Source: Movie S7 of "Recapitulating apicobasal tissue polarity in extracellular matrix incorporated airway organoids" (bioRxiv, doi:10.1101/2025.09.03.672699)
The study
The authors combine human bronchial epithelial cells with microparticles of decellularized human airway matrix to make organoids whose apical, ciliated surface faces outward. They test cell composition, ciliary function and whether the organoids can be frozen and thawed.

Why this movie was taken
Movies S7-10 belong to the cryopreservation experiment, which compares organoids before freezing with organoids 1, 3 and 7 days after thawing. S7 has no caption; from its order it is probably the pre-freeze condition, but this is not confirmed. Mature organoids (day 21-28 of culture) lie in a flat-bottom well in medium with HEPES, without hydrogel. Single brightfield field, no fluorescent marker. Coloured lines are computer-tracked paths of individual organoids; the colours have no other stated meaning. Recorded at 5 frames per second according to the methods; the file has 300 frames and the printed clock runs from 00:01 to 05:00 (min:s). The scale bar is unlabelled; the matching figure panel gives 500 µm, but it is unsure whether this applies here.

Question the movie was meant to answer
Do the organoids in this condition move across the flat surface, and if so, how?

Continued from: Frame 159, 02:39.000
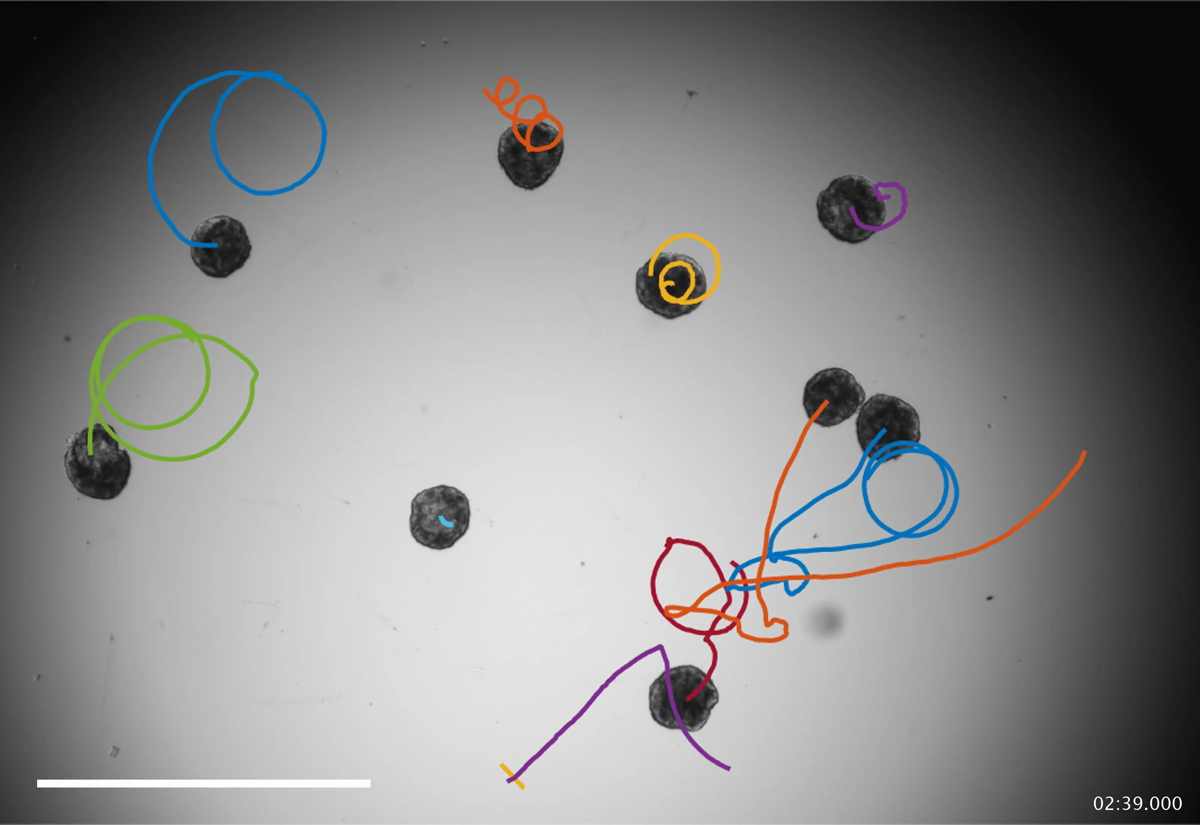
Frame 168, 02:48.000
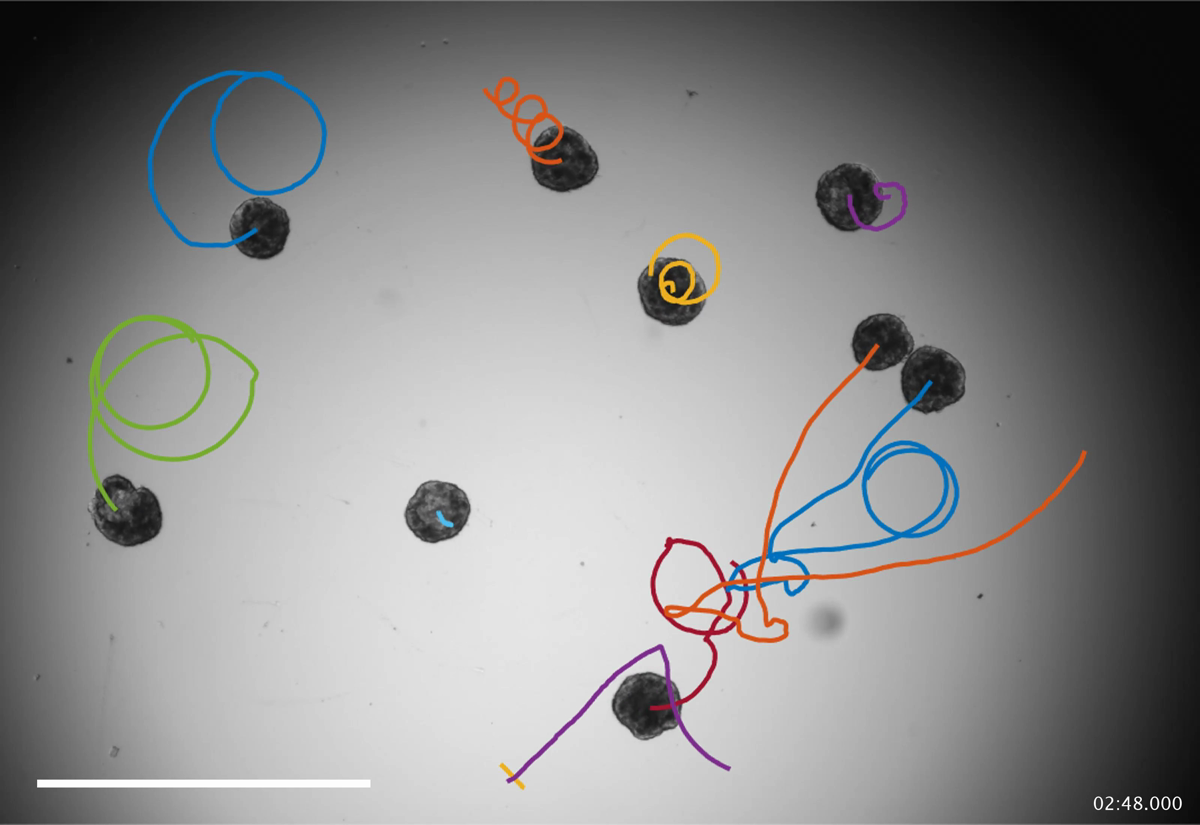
The coupled pair now behaves as an almost straight swimmer, turning the fast organoid's circling into net travel. The pair advances about one body diameter at near the fast organoid's solo speed, the neighbour slightly faster, with spacing unchanged. Their shared axis turns less than 10 degrees clockwise, whereas the fast organoid alone would have turned about 90, and neither body turns noticeably against the other. Two side-by-side thrusts probably largely cancel the clockwise torque, while a grip between the surfaces keeps the fast one from spinning on its own; adhesion remains unproven.

The dented organoid covers over half a diameter in nine seconds as it bends clockwise in clear medium, about a third faster than at the start, so the encounter did not damage its ciliary drive.

The uppermost organoid begins another counterclockwise bend while changing from tapered to rounder, again suggesting rolling. The notched and upper-left organoids continue their counterclockwise arcs, and the central one creeps while spinning. The paler one is waking up: its body turns nearly 30 degrees clockwise in nine seconds as its short track lengthens in a bend of the same sense, which suggests weak ciliary propulsion rather than drift.

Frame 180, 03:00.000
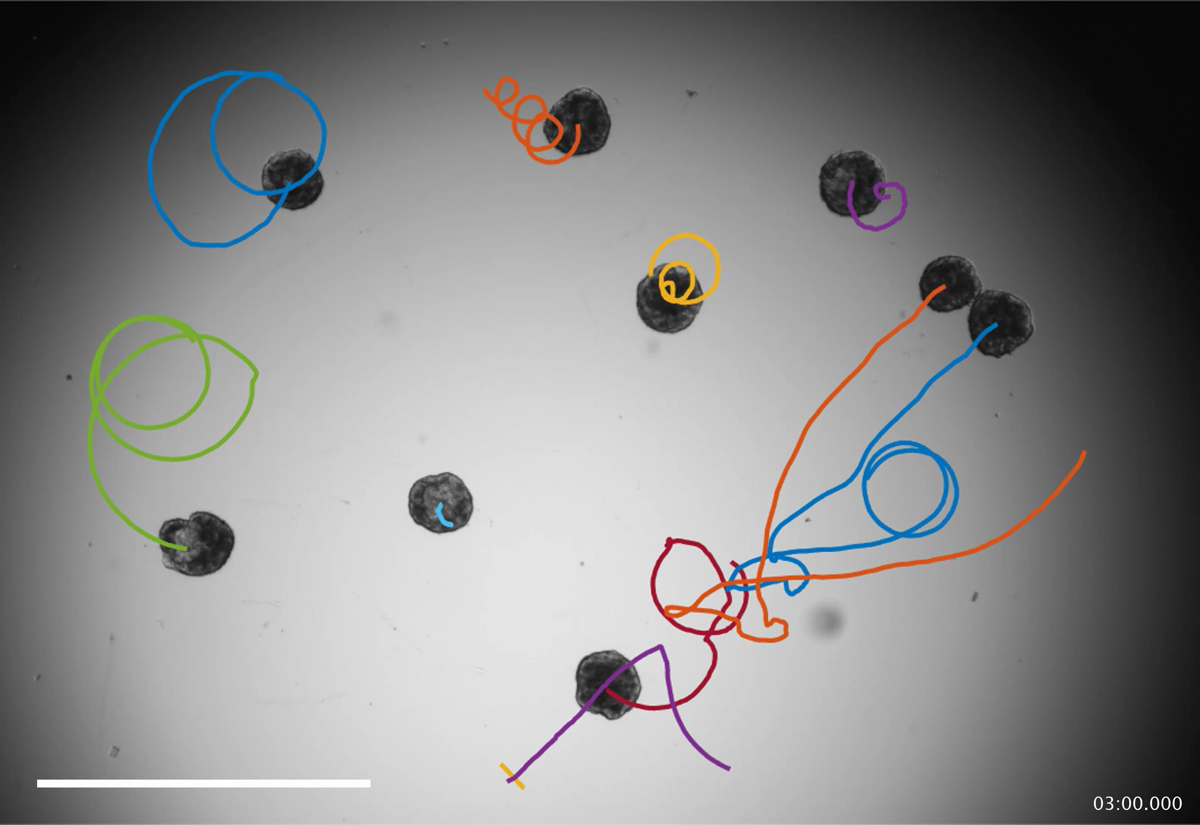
The coupled pair now swims as a nearly rigid unit, with its turning almost fully cancelled. Over twelve seconds the fast organoid and its neighbour each cover about 1.4 body diameters at nearly equal speed, around nine-tenths of the fast one's solo pace. Their shared axis rotates only a few degrees, and each body by less than about 10, whereas the fast organoid alone would have turned about 120. The neighbour's own torque was weak and also clockwise, so opposing spins are not the explanation; two offset thrusts, the stronger on the right flank, are. A lubricating film should let the fast one keep spinning, so mucus, meshed cilia or adhesion is more likely to hold them; which one is unproven.

The paler organoid keeps edging along a short, bending track, about 0.15 diameter, while its body turns about 45 degrees clockwise. The central one creeps roughly the opposite way. A shared drift is therefore unlikely, and very weak ciliary propulsion is now the better explanation than firm attachment.

The notched organoid moves over one diameter, its notch turning counterclockwise with its path, so its drive has recovered well. The upper-left organoid's wider loop has come back to meet its first. The uppermost begins a broader counterclockwise hook, probably as thrust gains on torque. The dented one still bends clockwise.

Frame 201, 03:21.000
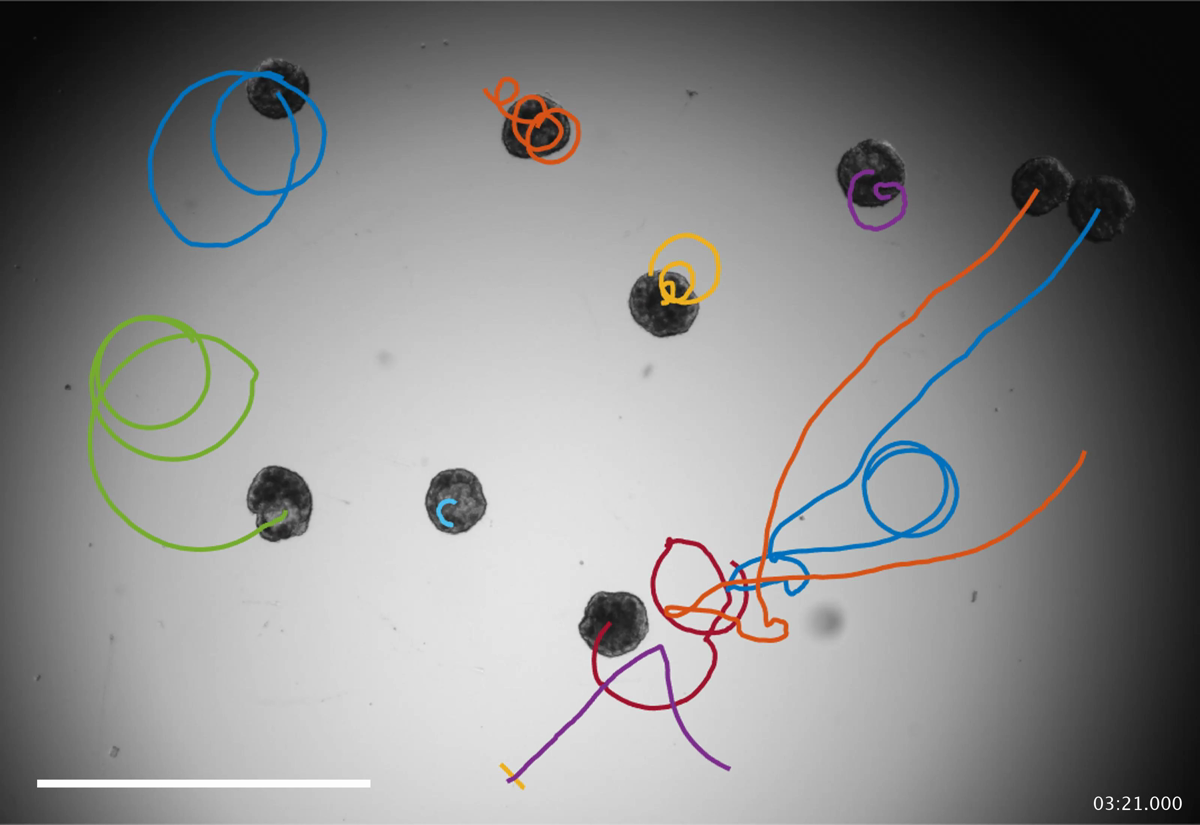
The coupled pair keeps swimming side by side, but now turns gently counterclockwise, against the fast organoid's own bias. On the outer flank, the fast organoid covers about 2.3 body diameters in 21 seconds and its neighbour about 2.1. Their spacing holds while their shared axis rotates about 15 degrees, so the near-perfect cancellation I described was temporary. Both bodies turn with the axis by nearly the same amount, so their contact still does not slip. Stronger thrust on the outer flank probably supplies this opposing torque; mucus, meshed cilia or adhesion could maintain the grip.

The notched organoid slows sharply in the second half while its notch keeps swinging counterclockwise, resembling its earlier stall. Its thrust or contact with the plastic therefore seems to vary repeatedly, while torque persists.

The paler organoid has now traced a tiny clockwise half-turn while its body turned with it, about 80 degrees in this interval. Thrust fixed to a rotating body gives exactly this, strengthening the case for weak ciliary propulsion, although flow from the approaching notched organoid might contribute. The uppermost organoid closes another counterclockwise loop, so torque still confines it. The dented one continues its clockwise arc.

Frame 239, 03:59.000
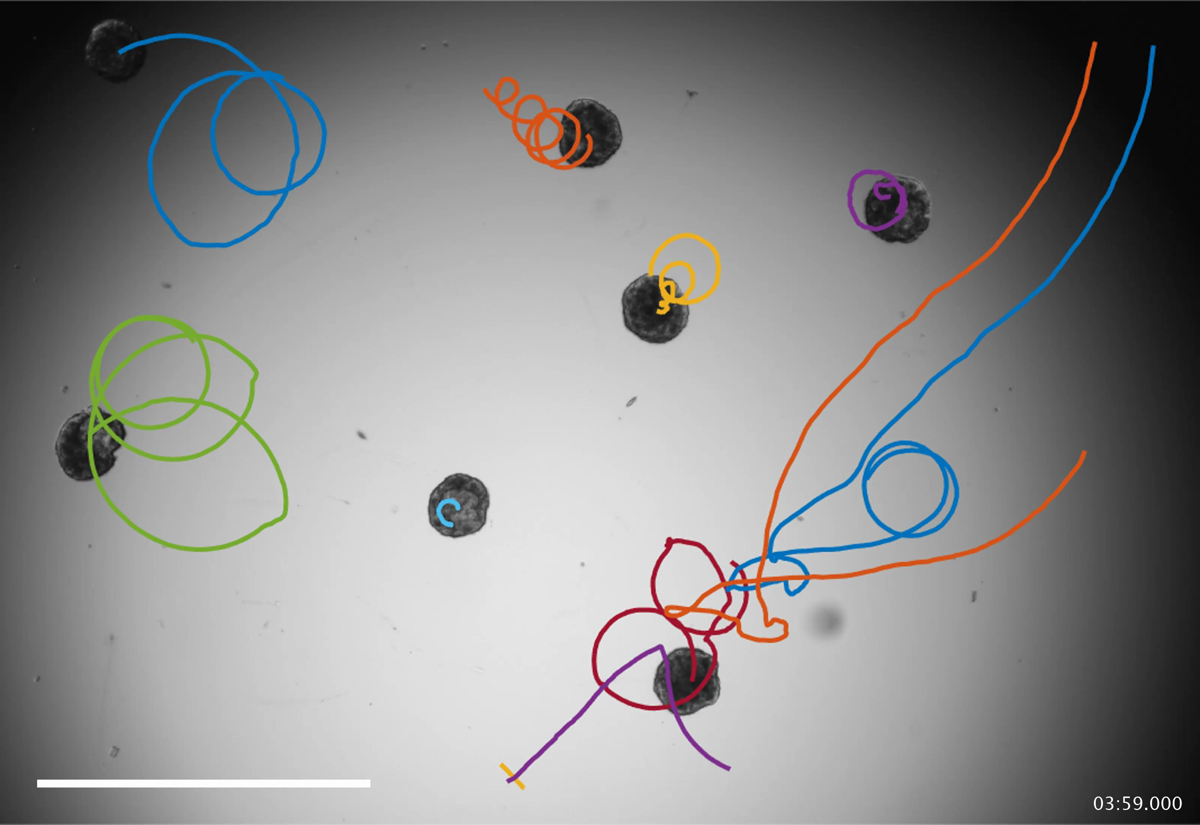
The coupled pair stays together until it swims out of view, so its coupling has persisted for well over two minutes. The fast organoid and its neighbour hold their spacing while their shared axis rotates another 20 degrees or so counterclockwise. Adhesion cannot now be resolved.

The notched organoid leaves its second stall abruptly and regains speed on another counterclockwise arc, its notch swinging with it. The two stalls lie about 75 seconds apart, and the same face of the organoid is on view in both. It is seen tilted differently in between, so a recurring tilt may periodically turn ineffective cilia or a catching edge toward the plastic, although its first lap passed the same view without stalling.

The uppermost organoid's counterclockwise loops have widened from one to the next at an unchanged spin, suggesting gradually rising thrust. The dented and slow organoids close clockwise loops at their own modest speeds.

The paler organoid's rotation and travel fade within ten to fifteen seconds and then cease, while the notched one is still only about three diameters away. Renewed catching on the plastic is a likely cause; loss of the passing organoid's flow is another. Suspended particles near the centre drift farther than the central organoid creeps before settling, and it spins steadily meanwhile, so its own cilia explain it better than flow.

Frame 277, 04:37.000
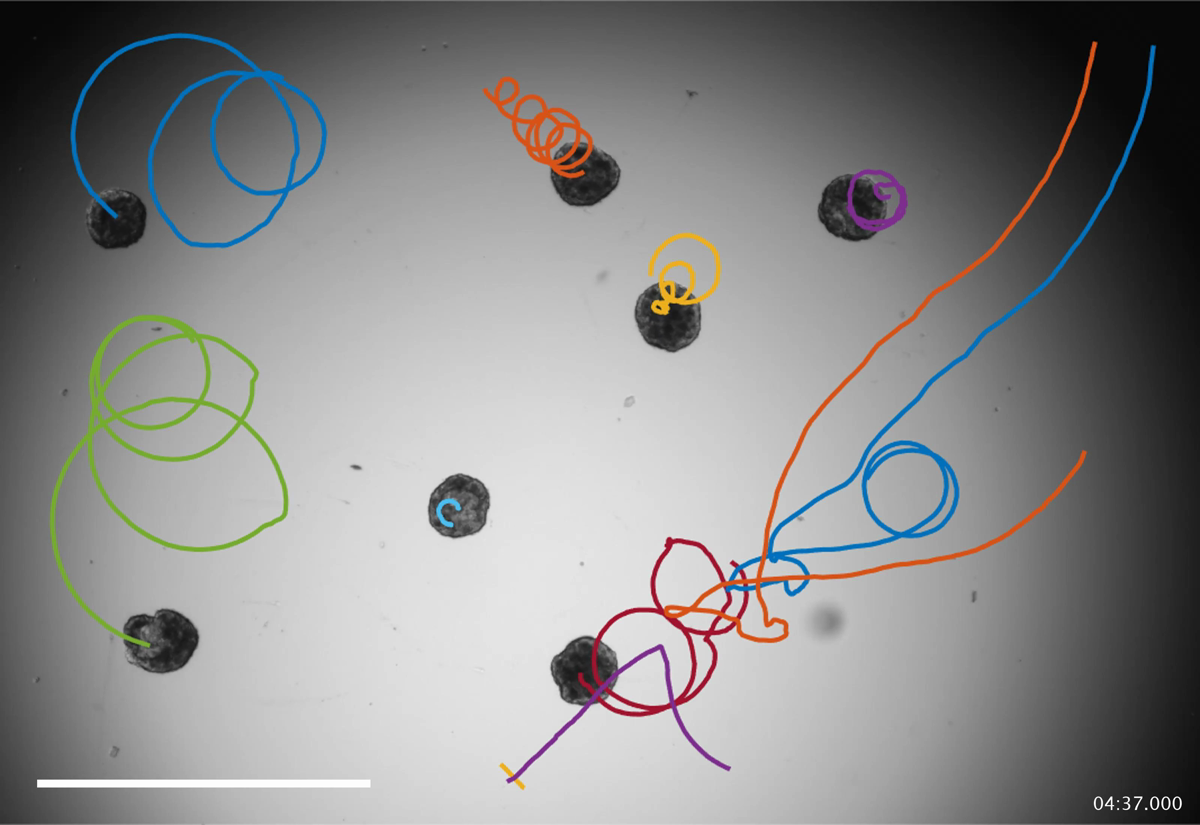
With the strong pair gone, the remaining organoids show their own drives without visible encounters, and each mobile one keeps its turning sense. The notched organoid glides about 3.7 body diameters in 38 seconds at a fairly even pace while its notch and path turn counterclockwise. No third stall appears, but for most of this time it shows a different tilt from the one seen in both stalls. That view is only now coming back, so the interval does not yet test the recurring tilt; occasional catching on the plastic remains possible.

The upper-left organoid follows its widest counterclockwise arc yet, at steady speed. Its torque has therefore probably weakened relative to thrust over successive loops, so the broadening I called temporary has returned. The uppermost one nearly completes another counterclockwise loop; the dented and slow organoids keep bending clockwise.

The central organoid makes a tiny clockwise loop, its original sense, its body still spinning at about 5 degrees per second, while a particle below it stays put. Residual ciliary drive explains its creeping, with torque intact and little thrust. The paler one neither travels nor turns, even as a nearby particle drifts, probably held by contact with the plastic.

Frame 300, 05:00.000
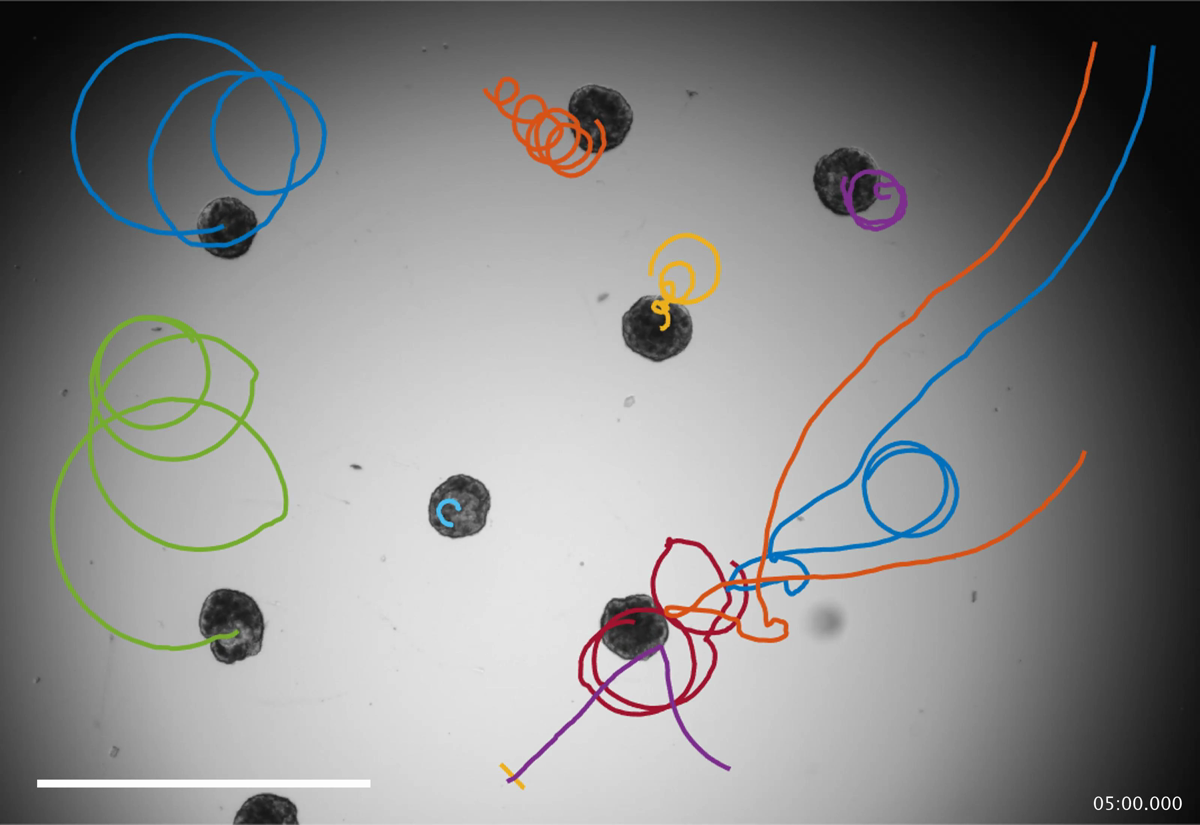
The notched organoid stalls a third time, as the same tilt comes round again. It glides at its usual pace for about eight seconds, then slows sharply while its notch and pale lobe keep swinging counterclockwise at about 5 degrees per second. All three stalls fall on the same flank of its successive loops but at different places on the plastic, with the same face on view and body orientations within roughly 50 degrees. This favours dependence on body tilt and orientation over one sticky spot; presenting weak cilia or a catching edge is plausible. Its first lap passed the same view without stalling, so the tilt alone is not enough.

Elsewhere each drive persists. The upper-left organoid advances about two diameters counterclockwise, the uppermost one arcs counterclockwise, and the dented and slow ones bend clockwise. The central one creeps, still spinning, and the paler one stays still. An untracked organoid of unknown identity edges in from below.

Over five minutes most organoids move, largely in persistent arcs of either handedness, with bodies that turn as their paths turn. Ciliary thrust combined with torque explains this best. Encounters redirect, roll or couple some of them. Cilia themselves are unresolved, and pre-freeze status remains unconfirmed.

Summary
Multiciliated cells on each organoid's outward-facing epithelium probably act together as its motor, and uneven or offset beating leaves both thrust and torque. Nine of eleven organoids travelled from the start, and the bodies of the freely circling ones turned in the same sense as their paths. The fastest completed a clockwise loop in about 35 s, while the notched one took about a minute counterclockwise.

Encounters changed these courses. At about 00:35 the dented organoid rolled a neighbour onto another face; it left on a new, nearly straight course without spinning. The fastest met another at about 00:55. These two travelled together, reached the dented organoid at about 01:18, and the trio turned slowly as a group until about 02:15. The pair then escaped and swam side by side, leaving view before 03:59. The dented organoid resumed clockwise circling.

Isolated organoids kept their turning sense but not always their loop size: the upper-left, notched and uppermost loops widened. The central organoid lost most of its travel yet kept spinning at about 5 degrees per second. The paler one made one slow half-turn, mostly between 02:40 and 03:30, then stopped. Beating itself was never resolved.

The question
The movie answers partly. It clearly shows that most organoids cross the flat surface, mainly by gliding along arcs and loops of either handedness; some nearly stall or spin in place. The tracks at 00:49 and 05:00 show this best. The frames at 01:39 and 02:48 show encounters trapping organoids, then two leaving together. Opposed headings argue against a shared current, and the speed argues against cell crawling, so ciliary propulsion is the best explanation, but it is inferred without visible cilia or an inhibited control. In related work, airway spheroids with immotile cilia moved little [PMC12467051], and ciliated ones ran in loops or straight lines at 5-50 µm/s [PMC10811512]. Absolute speed is uncertain: 300 frames at 5 per second would last one minute, not five. If the bar is 500 µm, the fastest moved at about 11 µm/s by the clock, or about 57 µm/s at 5 frames per second. Pre-freeze status is also unconfirmed.

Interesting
1. Two coupled organoids travelled far straighter than the fast one alone (02:39-03:21), their bodies turning only with their shared axis. Both spun clockwise before they met, so opposed torques do not explain it; offset thrusts may. The grip is fairly certain, its cause is not. Two organoids also meet and leave together in Movie S1. Test: follow many pairs with tracer beads; add a mucolytic to see whether they separate.

2. Loop size drifted in different ways. The uppermost organoid kept its spin and sped up, the central one kept its spin and lost thrust, and the notched and upper-left ones spun more slowly. A uniform change in beat frequency should scale thrust and torque together, so tilt or patchy ciliary change may be responsible. Several organoids show the same views about once per turn, a sign of a tilted spin axis. The drift is clear, the cause a guess. Test: label surface landmarks and cilia, image from the side, and map beating at high speed.

3. The notched organoid stalled three times while still rotating, each time showing the same face, but its first lap passed that view without stalling. Dependence on tilt is therefore likely but incomplete; catching on plastic remains possible. Test: record more loops on non-adhesive and plain plastic, tracking body orientation.

